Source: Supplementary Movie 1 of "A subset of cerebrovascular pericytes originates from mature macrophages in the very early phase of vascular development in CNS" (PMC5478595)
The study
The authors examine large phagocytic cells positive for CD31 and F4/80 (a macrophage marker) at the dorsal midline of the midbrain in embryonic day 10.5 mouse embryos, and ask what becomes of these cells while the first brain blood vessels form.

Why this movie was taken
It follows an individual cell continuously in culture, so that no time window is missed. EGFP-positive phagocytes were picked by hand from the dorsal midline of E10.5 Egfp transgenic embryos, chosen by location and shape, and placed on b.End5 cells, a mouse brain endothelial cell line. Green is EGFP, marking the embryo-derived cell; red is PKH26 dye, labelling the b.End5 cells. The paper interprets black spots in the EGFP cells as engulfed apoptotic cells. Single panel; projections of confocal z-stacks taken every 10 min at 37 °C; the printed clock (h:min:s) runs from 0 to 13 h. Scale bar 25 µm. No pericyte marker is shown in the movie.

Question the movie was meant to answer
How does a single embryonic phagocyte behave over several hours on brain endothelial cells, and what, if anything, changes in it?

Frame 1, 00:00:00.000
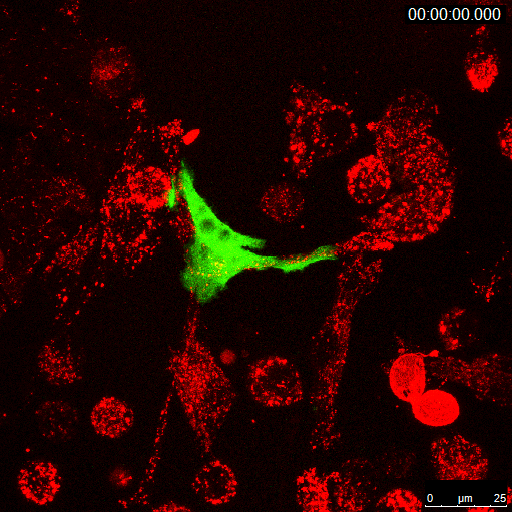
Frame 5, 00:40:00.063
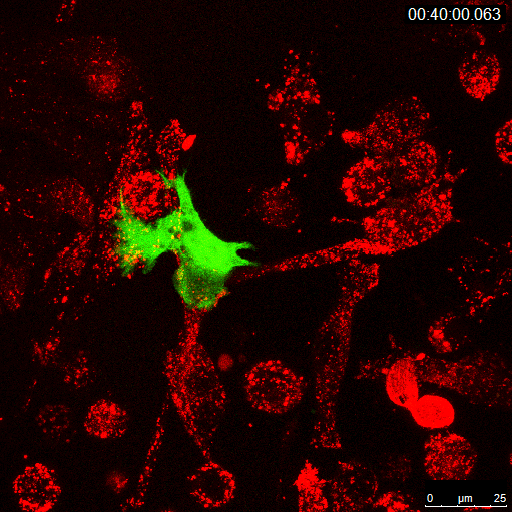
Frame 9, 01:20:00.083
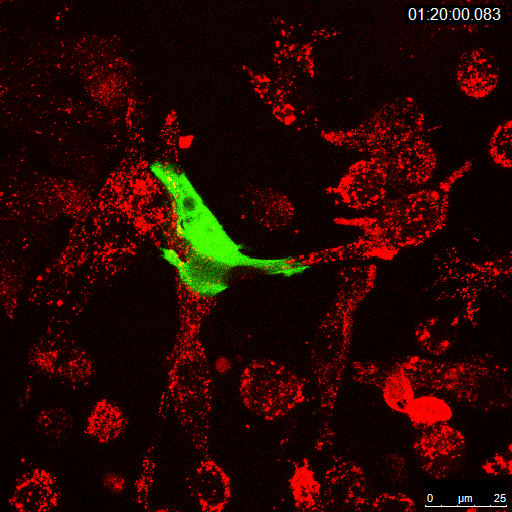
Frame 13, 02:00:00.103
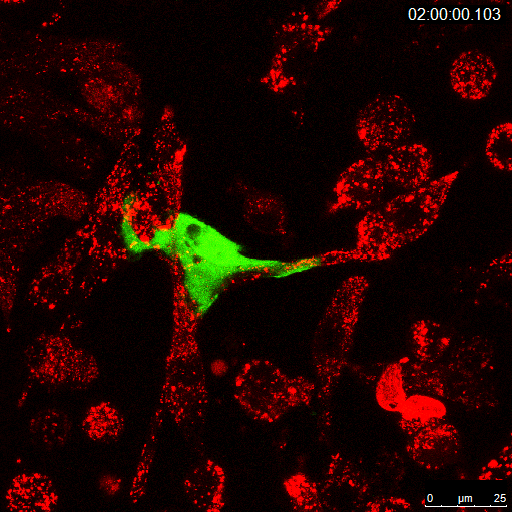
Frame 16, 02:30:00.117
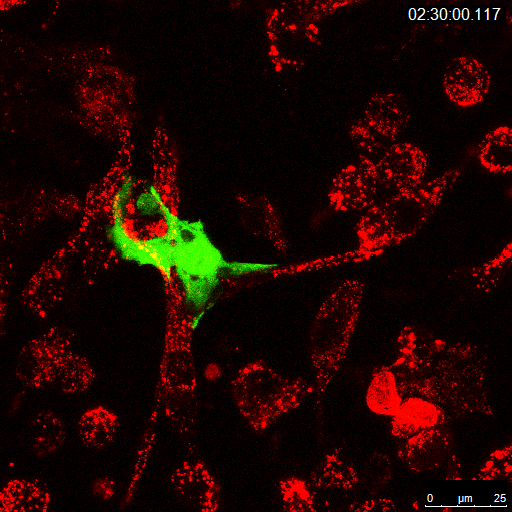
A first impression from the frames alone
Motility switch across the division: a nearly stationary mother, two fast-moving daughters. Frames: for 4 h the mother's body stays beside the same spindle cell while only its arms explore. Within an hour of the rounding, both daughters relocate. One very probably covers about 60 µm between 5:20 and 5:30 and about 45 µm by 6:50, and both leave the field by about 8:10. The cargo-like compartments fade in the same period. Inference: the switch could come from loss of phagocytic load, release of old adhesions at mitosis, smaller cell size, or adaptation to culture. The notes describe the moves but not this before/after contrast.

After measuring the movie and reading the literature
Parked phagocyte divides; daughters leap away, then park
One embryonic brain phagocyte kept its body in one place for more than four hours, and after it divided both of its daughters left in sudden leaps separated by long stops; with one dividing cell and no undivided cell for comparison, the movie cannot show that division caused the departure.

The count comes first: one mother, one division, two daughters. Both daughters left the birth site and the field (2 of 2), but only one was fast over most hours, and no undivided phagocyte was filmed. The available test of a change in relocation rate did not reach significance: none in 4.33 mother-hours against four in about six daughter-hours, P = 0.11, or 0.17 when the late parked period is included.

Before division the cell was anchored with restless arms. Its body stayed within about 4.4 µm (rms) of one place, with median hourly displacement of 4.7-6.6 µm, while one arm reached a red cell cluster some 60 µm away and withdrew. It rounded at 4:10-4:20, and two bodies were present by 4:50, as in Fig. 3b.

Afterwards the daughters leapt and parked. A crossed about 50 µm to a red cell, then stayed for over two hours, nearly as confined as the mother. B waited an hour, jumped 60 µm to the cluster the mother's arm had touched, parked for 70 min, and left in steps of 20-40 µm. A cell that is probably B later parked at the lower edge for about two hours. 'Two fast-moving daughters' is therefore too strong.

The microscope does not make the contrast. A refocus or stage jump at 2:40 has a stationary mother on both sides, drift is small, and endothelial-cell motion shows no upward trend. Fig. 3c shows two bright EGFP cells outside the movie frame, compatible with these daughters (inference).

The cause is untested. Cargo loss is a fair rival, because vacuolated macrophages elsewhere move slowly until they digest. Here the largest compartment shrank from 15.6 to 5.6 µm² without the body moving, although total detected area stayed at 16-24 µm² and detection is rough. I lean to mitosis-linked release at 0.40, barely above an unrelated long dwell at 0.35.

The paper reports division, and its supplement says daughter cells migrate by two days in culture; in the passages and figures examined I found no motility comparison. A pause-then-leap burst over about three hours after mitosis is documented with controls in embryonic mesenchyme. What remains is one uncontrolled possible case in one phagocyte, worth a division-aligned count.

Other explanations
1. Leap-and-park motility unrelated to division; the mother had a long dwell. FOR: P = 0.11-0.27; A's 2.2-h and B's 1.2-h stops resemble the mother's confinement (spread 7.2 and 9.0 against 4.4 µm); start of her dwell unseen. AGAINST: none in 4.3 h, then both cells gone from the site within an hour. 0.35.
2. Cargo load slows the mother, digestion frees it. FOR: vacuolated zebrafish macrophages slow transiently, and beads impair migration; the largest detected compartment fell 15.6 to 5.6 µm² over f17-25. AGAINST: total compartment area stayed 16-24 µm² in that span and the body did not move; compartments up to 15 µm² were detected after division (f29, f32), though the f32 ring may be a loop or new engulfment; rounded cells are saturated. 0.12.
3. Culture adaptation or pericyte-like change with time. FOR: NG2 at the end (Fig. 3d). AGAINST: b.End5 motion flat, but b.End5 cells are no phagocyte control. 0.10.
4. Refocus, drift or another green cell. FOR: focus change at f17; a 10-min gap spans the 60 µm leap. AGAINST: same setting on both sides of the division; B vanishes as a body appears at the cluster, with a faint process toward it at f33; Fig. 3c shows two bright EGFP cells plus a dim remnant. 0.03.

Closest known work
Nearest: PMC10553821 (passages opened). Embryonic mesenchymal cells in mouse and chicken skin separate at cytokinesis, often pause, make saltatory leaps over about 180 min, then slow. Same: pattern and rough time scale. Differs: fibroblast lineage in tissue, many cells, non-dividing controls. Left as new: one possible instance in one embryonic phagocyte, uncontrolled.
PMC4819607 (passages opened): zebrafish macrophages slow while vacuolated and resume later; beads impair migration. Same: cargo-speed link. Differs: no division.
PMC5758709 (passages opened): yolk-sac macrophage progenitors in vivo; passages concern transport in blood.
PMC8341987 (abstract only): microglia divide during repopulation; post-division speed not checked.
PMC7262594, PMC7428013 (abstracts only): fly macrophage engulfment and apoptotic overload.

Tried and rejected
Refocus at f17 as cause of the contrast: rejected. General speed-up: rejected for b.End5 cells only. Soma tracking gave small mother steps too (median 1.6 µm, max 6.1 excluding f16-17). Median 10-min centroid step separates cells poorly (mother 4.2 and 2.9, A 7.0, B 8.4 µm), as arms move the centroid; net displacement used. Relocation count is threshold- and merging-dependent: at 15 µm the detector finds 3 for A and 4 for B, so only 20-30 µm was kept; the mother was not put through it, but her spans of 14.3 and 16.5 µm lie below 20. Compartment detection picks up gaps and fails on saturated rounded cells. Motion outside the field is unmeasured.

